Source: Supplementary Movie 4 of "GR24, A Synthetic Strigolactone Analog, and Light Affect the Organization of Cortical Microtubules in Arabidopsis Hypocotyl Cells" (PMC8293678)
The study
The authors grow Arabidopsis seedlings, wild-type (Col-0) or the strigolactone-insensitive mutant max2-1, in light/dark cycles or in constant darkness, with or without the synthetic strigolactone GR24 or TIS108, an inhibitor of strigolactone biosynthesis. They measure hypocotyl (seedling stem) growth and examine the cortical microtubules, which lie beneath the plasma membrane.

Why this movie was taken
It is one of a set of time series comparing microtubule dynamics between treatments. It shows a hypocotyl epidermal cell of a dark-grown (etiolated) Col-0 seedling grown for 4 days on medium with 3 µM TIS108, so the drug is present throughout and nothing is added during filming. Green is GFP-MBD, a microtubule-binding marker that labels microtubules, single or bundled. Single panel, live structured illumination microscopy (SIM), 63× objective. The printed clock runs from 0 to 905 s over 30 frames (about 31 s apart if evenly spaced; the paper quotes about 0.4 frames per second, so the file may be subsampled). Scale bar 10 µm.

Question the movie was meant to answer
How do individual cortical microtubules and their ends behave over time in a cell grown with TIS108?

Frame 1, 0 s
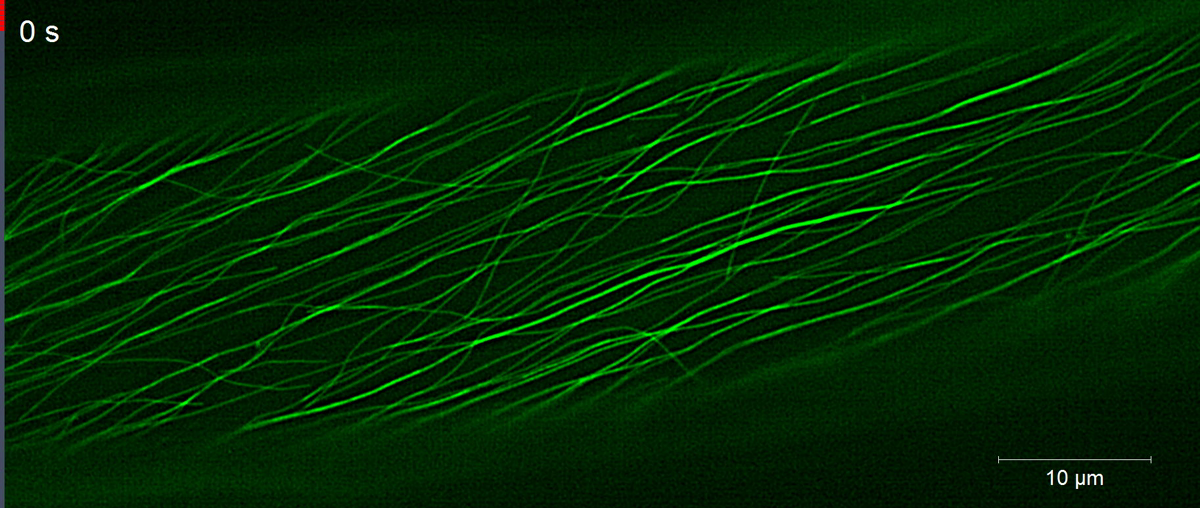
The cortical array of this epidermal cell lies just beneath the plasma membrane, where its microtubules help guide cellulose synthase and so influence the direction in which the wall yields. Such arrays have no central organizer. From other work, new microtubules mostly arise at γ-tubulin complexes on existing ones, plus ends switch between growth and shrinkage, minus ends freed by katanin slowly lose subunits, and shallow encounters zip microtubules into bundles while steep ones lead to crossover or collapse. The seedling has grown on TIS108, which should have lowered its strigolactone, so the movie probes an adapted state: how often ends grow, pause, shrink or get severed.

At the start, the array is dense and well aligned, running obliquely to nearly lengthwise along the cell. In other hypocotyl studies, this orientation is commoner in cells that have slowed their elongation, but growth is not measured here. GFP-MBD marks thick, bright strands, probably bundles, that split into fainter ones, and abrupt drops in brightness along strands probably mark ends inside bundles. A few thin microtubules cross steeply over the bundles, and a short isolated one shows both ends. These are the best places to watch dynamics, though one frame cannot reveal polarity or stability, and GFP-MBD can itself promote bundling.

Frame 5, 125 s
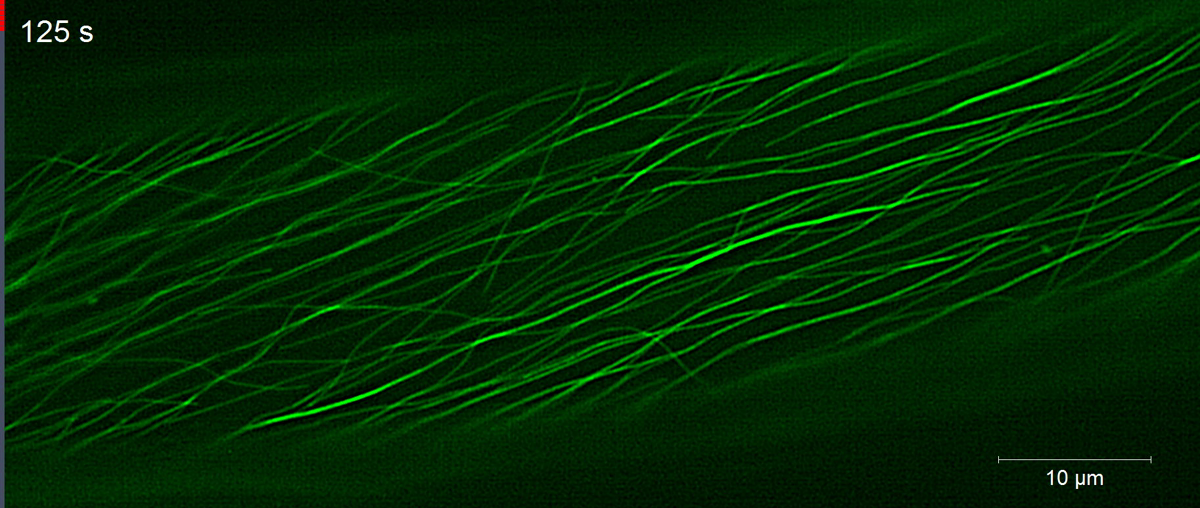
Individual microtubules are turning over quickly while the overall alignment and the thick bundles persist. The long microtubule that crossed steeply over the central bundles has undergone catastrophe. Its upper end, still advancing or intact at 62 s, lost at least 5 µm and probably nearly 9 µm by 93 s (10-17 µm/min), then a further 1.6 µm, leaving a stub about 2 µm long above the brightest bundle. Its lower end receded only about 2 µm over the whole interval. The fast end is probably a plus end, the slow one a released minus end losing subunits.

The short isolated microtubule shows a rescue: one end first shortened by about 1.3 µm, then grew at roughly 5 µm/min and slowed, leaving it more than twice its original length. Its other end crept back about 0.6 µm, so the active end is probably plus and the other a slowly dissolving minus end. The lower end of the steep microtubule left of centre also lost about 2 µm by 93 s. Nearby, a gap has opened along a once-continuous oblique strand. Severing followed by shrinkage could explain this, but so could one of two overlapping microtubules depolymerizing. Without a control none of this can be credited to TIS108.

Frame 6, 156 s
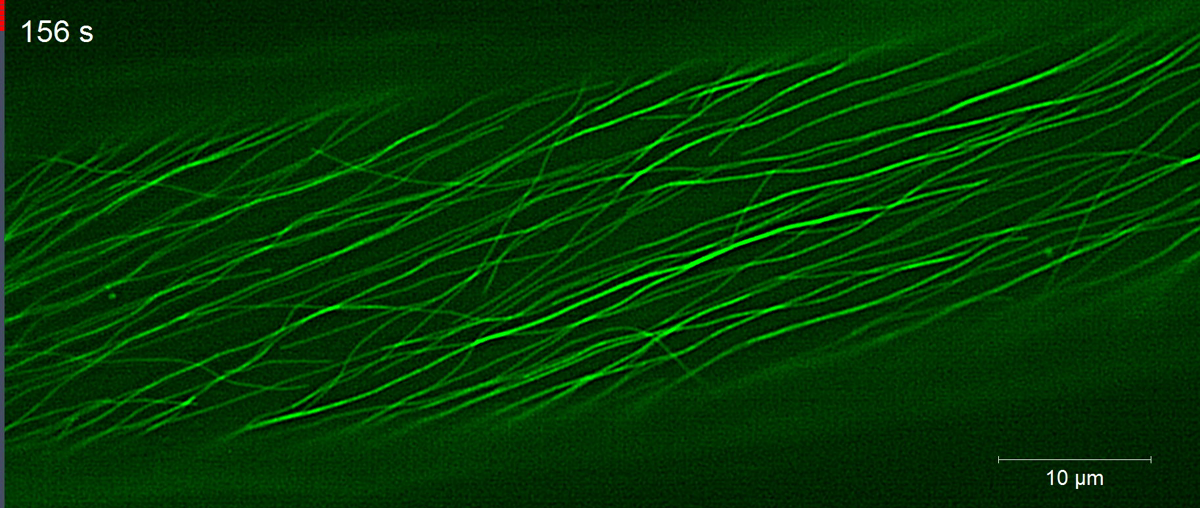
The collapsed steep microtubule has been rescued. From the stub left above the brightest central bundle at 125 s, its upper end has regrown by about 3.4 µm across the neighbouring gap, roughly 6.5 µm/min, which suits a plus end that has re-formed its GTP-tubulin cap. It follows almost the old path, and its lower end is where the slow recession had brought it, at the edge of the bundle. That makes regrowth of the same microtubule likelier than a new branch nucleated from the bundle.

The transverse microtubule farther up did the reverse: its active end lost at least 3.5 µm, a second catastrophe at that end. Growth and shrinkage therefore coexist in this stably aligned array.

The brightest bundle has dimmed over only about 2 µm, just to the lower left of where its two strands merge, while the rest stays bright. One member may have shortened there and left its partners in place, but the change is small. The free lower end of the steep strand left of centre, which lost about 2 µm by 93 s, has nearly stopped.

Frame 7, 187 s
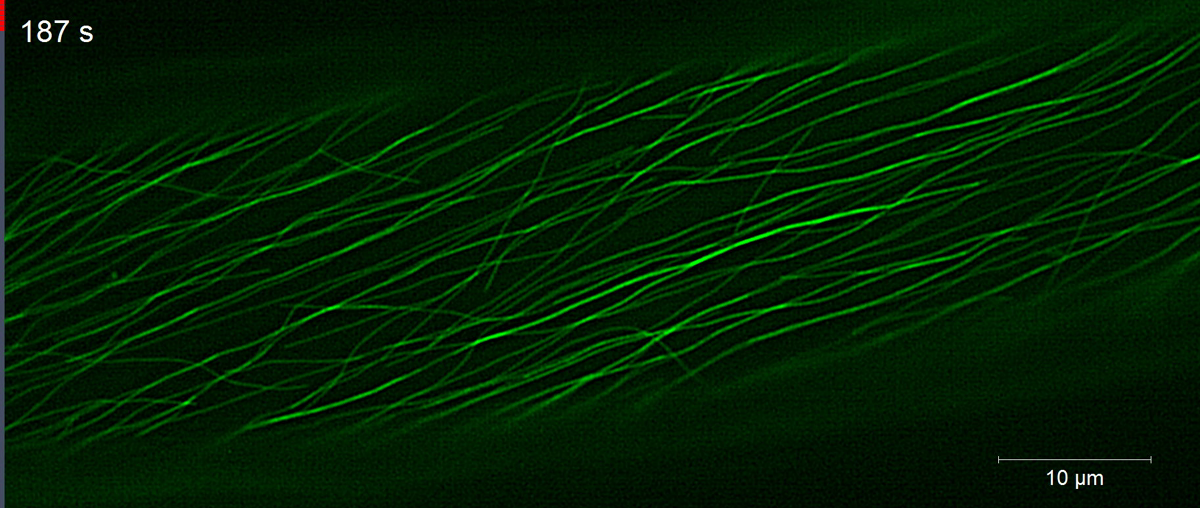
The rescued steep microtubule now grows at one end while losing subunits at the other, so it is treadmilling. Its upper end gained a further 3.7 µm, about 7 µm/min, passing over shallower microtubules without collapsing or bundling. Its lower end has cleared the bright central bundle by about 0.6 µm, continuing a recession of roughly 1.4 µm/min since 93 s. These rates resemble plus-end growth (7.4 µm/min) and minus-end shrinkage (1.4 µm/min) measured in wild-type cotyledon cells (PMC5443160), which strengthens the polarity assignment.

Meanwhile, a thin microtubule descending across the array in the upper left has lost at least 5 µm from its inner end, while its outer end receded only slightly. That is faster than the growth and probably follows catastrophe.

The bright central bundle shows no clear further thinning, although the whole frame is dimmer. The free lower end left of centre creeps back by only about 0.1 µm, and the overall alignment is unchanged.

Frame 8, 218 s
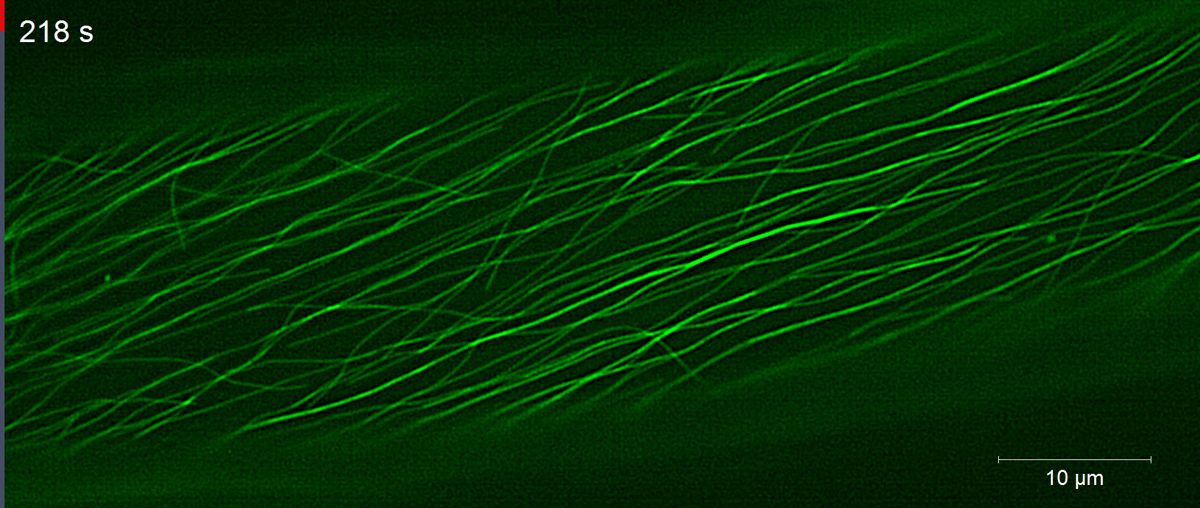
Rescue is now visible in the upper left: the inner end of the thin descending microtubule, which lost at least 5 µm before 187 s, has regrown by about 3.5 µm, roughly 7 µm/min, on a slightly lower path. Its outer end has hardly moved. Loss then regrowth at one end strongly suggests a plus end whose stabilizing GTP-tubulin cap collapsed and re-formed. The transverse microtubule farther right has also been rescued, regaining about 2.5 µm at its active end.

Farther left, a curved, steep microtubule about 5 µm long now crosses the array where none was evident. Growing that length within 31 s would need about 10 µm/min, faster than other growing ends here, and a second curved strand has appeared close to the left edge at the same time. Sideways movement or a shift into focus is therefore as plausible as nucleation.

The steep microtubule right of centre gained at most about 0.6 µm at its upper end, so its plus end has probably paused, while its lower end lost a similar length. The free end left of centre also recedes slightly. The central bundle is unchanged.

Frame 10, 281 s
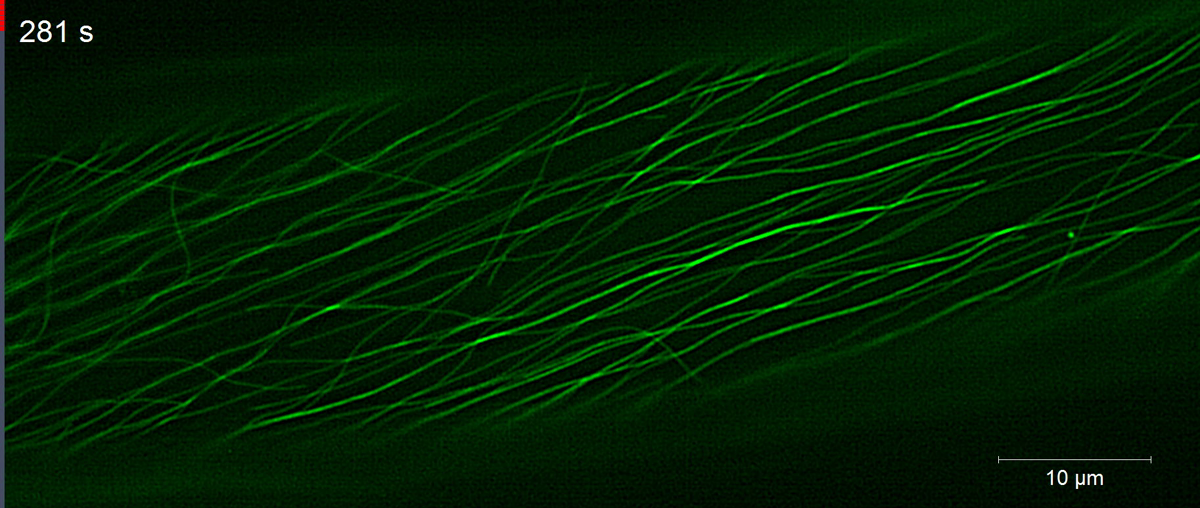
Catastrophe has now caught two of the outliers while the aligned bundles persist. The steep microtubule above the bright central bundle kept most of its length until 249 s, its lower end receding by a further 0.8 µm, then vanished by 281 s. Losing about 7 µm within 31 s means at least 14 µm/min if one end did it all, so the pause at 218 s probably preceded loss of its GTP-tubulin cap. This is the second collapse of that microtubule, and this time it was not rescued. Neighbouring strands stay sharp, so general dimming cannot explain it.

The short, nearly transverse microtubule farther up grew at least 1 µm by 249 s, then lost at least 5 µm from the same end, leaving a stub of about 1.5 µm. Its other end kept creeping back by about 0.1 µm per frame, again suggesting an active plus end and a slowly losing minus end.

The curved microtubule on the left lengthened by about 2 µm, mostly before 249 s. The second curved one, faint at the left edge at 218 s, has swung about 2.5 µm inward while its upper end stayed in place, so part of it is probably poorly attached to the membrane and was pushed by cytoplasmic flow.

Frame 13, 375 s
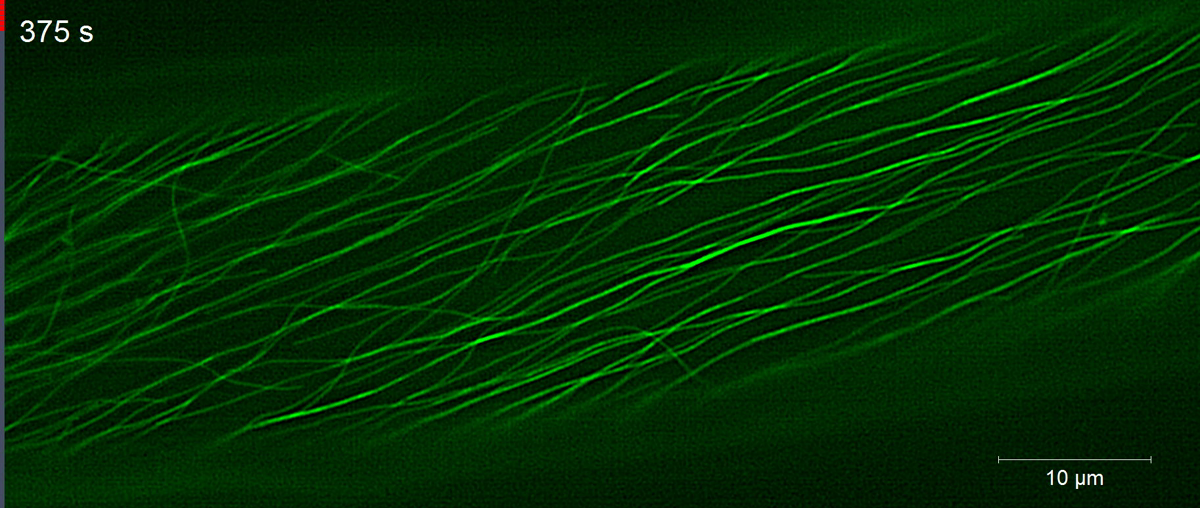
Plus-end dynamics continue at both extremes: outliers switch repeatedly, while a microtubule growing along the main alignment adds polymer steadily. The thin descending microtubule in the upper left lost about 6-7 µm from its inner end by 343 s, then regrew roughly 2 µm by 375 s. Repeated switching at the same end strengthens its assignment as plus. Its outer end has receded more than 1 µm since the start, so it behaves as a slowly depolymerizing minus end.

The transverse stub has been through the same cycle. It regrew about 2 µm or more by 312 s, collapsed to about 0.7 µm by 343 s, and had regained about 1.5 µm by 375 s. Even very short remnants can therefore be rescued.

In the upper right, a faint microtubule end advanced by about 7 µm from 281 to 343 s, roughly 7 µm/min, and ran onto a strand already lying along the array, which brightened over the overlap. Growing nearly parallel, it probably joined that strand as a bundle, so this kind of addition helps maintain the array.

The curved, steep microtubule on the left persists, so discordant orientation does not guarantee rapid loss.

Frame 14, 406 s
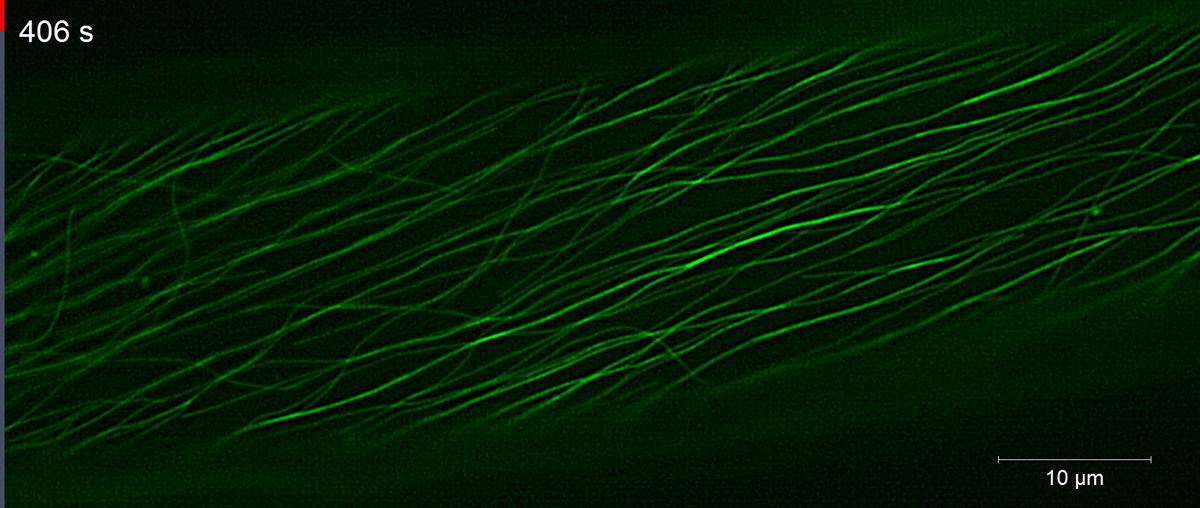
Regrowth dominates the most dynamic outlier: the thin descending microtubule in the upper left, rescued by 375 s, has added roughly another 3.5 µm at its inner end, about 7 µm/min. It crosses several oblique strands as it goes. Rescue here is therefore sustained growth, and encounters with the array have not yet stopped it. The transverse microtubule farther right is growing again too, by at least 1 µm.

Other free ends mark slow loss. One near the right end of the cell recedes by about 0.4 µm, and the lower end of the steep microtubule left of centre has now withdrawn about 4 µm since the start, most of the way to its first crossing, as minus ends shedding subunits would. Two ends toward the right held position. Lower down, a bright strand has faded beyond a shallow crossing with its neighbour but persists before it, so polymer was probably lost from that stretch, though a small focus shift could contribute.

A bright punctum beside the steep microtubule at right moved about 0.8 µm, and others are now clear at the left. They are probably organelles or marker aggregates, not microtubule ends. Overall alignment is unchanged.

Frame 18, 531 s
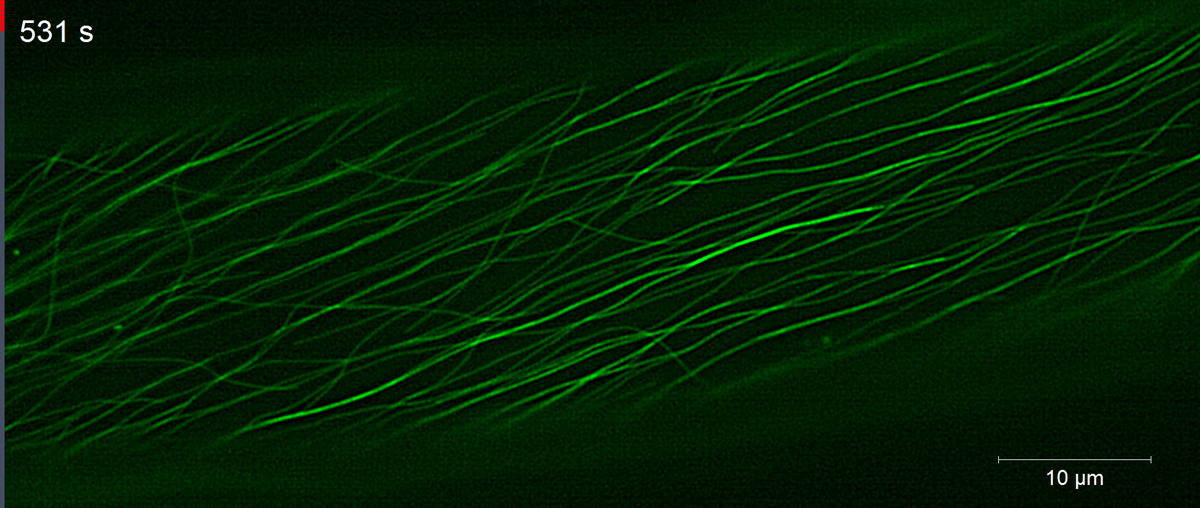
A new outlier is born mid-cell while the aligned array keeps its overall pattern. Just above the brightest bundle, nothing is visible at 437 s; by 468 s a thin microtubule about 1.8 µm long starts from a neighbouring strand, and it reaches roughly 5 µm by 500 s, about 6 µm/min. Its upper end stays on that strand and it leaves at about 40°, which suits branching nucleation with a plus end growing outward, though γ-tubulin is not labelled. By 531 s its growing end has met the bundle below, bent, and run along it for about 1 µm, where the strand is brighter: a shallow encounter that probably zippered.

Elsewhere the upper-left outlier lost about 2 µm at its inner end by 437 s, then recovered by 468 s and reached the aligned strands. The transverse microtubule vanished by 437 s. A free end between aligned neighbours right of the brightest bundle receded about 0.8 µm over 125 s, so it is probably a minus end losing subunits slowly. The steep microtubules at left and right persist.

A punctum, probably the one near the right-hand steep microtubule, reappears at successive positions along the lower cortex, almost 20 µm away by 531 s. Such travel favours an organelle over a fixed marker aggregate, perhaps carried by actin and myosin.

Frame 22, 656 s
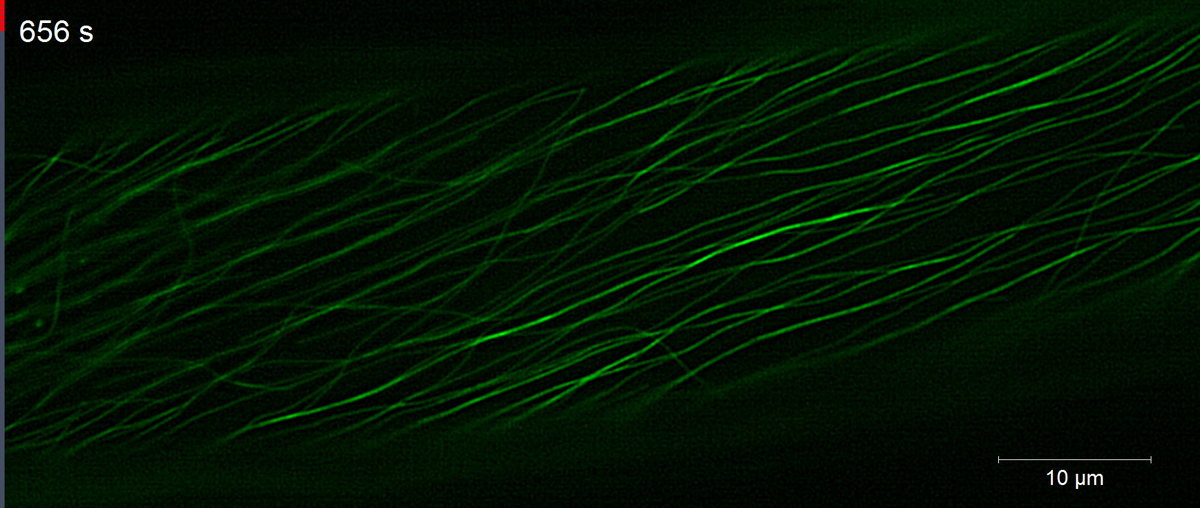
The array keeps trading polymer between microtubules, with growth and loss side by side. The mid-cell outlier above the brightest bundle kept its length until 625 s, its far end held about 1 µm along the bundle, then vanished by 656 s together with the extra brightness it had given the bundle. Although this frame is dimmer, similarly thin neighbours remain visible. Losing about 6 µm within 31 s suits a paused plus end undergoing catastrophe, the same pause-then-loss sequence seen in the steep outlier lost by 281 s, so zippering had not protected it.

Farther up, a faint end between aligned strands advanced about 6-7 µm from 562 to 625 s, a rate of 6-7 µm/min that again suits plus-end growth. Nearby, a shallow strand lost its bright segment over about 5 µm by 593 s, leaving a fainter partner, and the step in brightness then moved by only about 1 µm either way. One bundled microtubule probably shortened, then paused.

The left end has blurred, probably from a focus shift, so its fading strands are not good evidence of disassembly. The travelling punctum, if the same one, covered more than 20 µm further by 625 s, supporting organelle transport.

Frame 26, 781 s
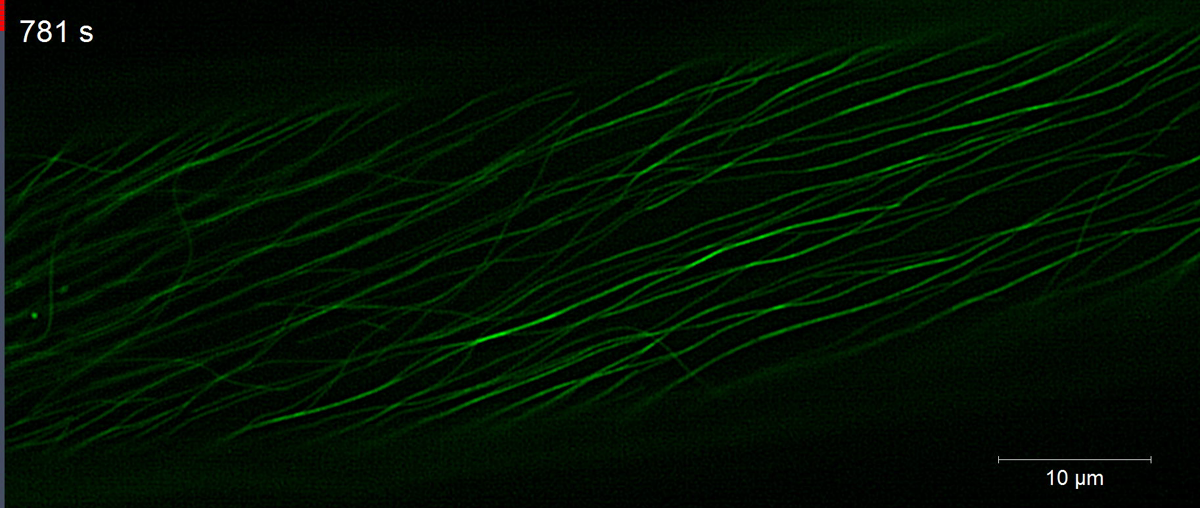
Catastrophe and rescue continue at single ends, while the array's alignment hardly changes. Just below the brightest central bundle, a thin microtubule crossing its neighbours at a steeper angle lost about 6 µm from its upper end by 718 s. It had begun to regrow by 750 s and by 781 s had regained most of that length along nearly the same path, averaging roughly 6 µm/min. That rate matches earlier growing ends, so this is probably a plus end, although the strand is faint.

Above that bundle, a step in brightness on a shallow strand, probably the one seen to halt by 593 s, receded about 3 µm by 687 s and then held for over 90 s. One bundled microtubule probably shortened and paused again, leaving its partner intact. The bundle itself is losing polymer: over several micrometres of its upper-right part the signal falls between 750 and 781 s by about a fifth relative to the stretch beside it, which general dimming cannot explain, so a member has probably depolymerized.

The left end is slightly sharper again, supporting a focus shift rather than disassembly, and both steep outliers there have persisted.

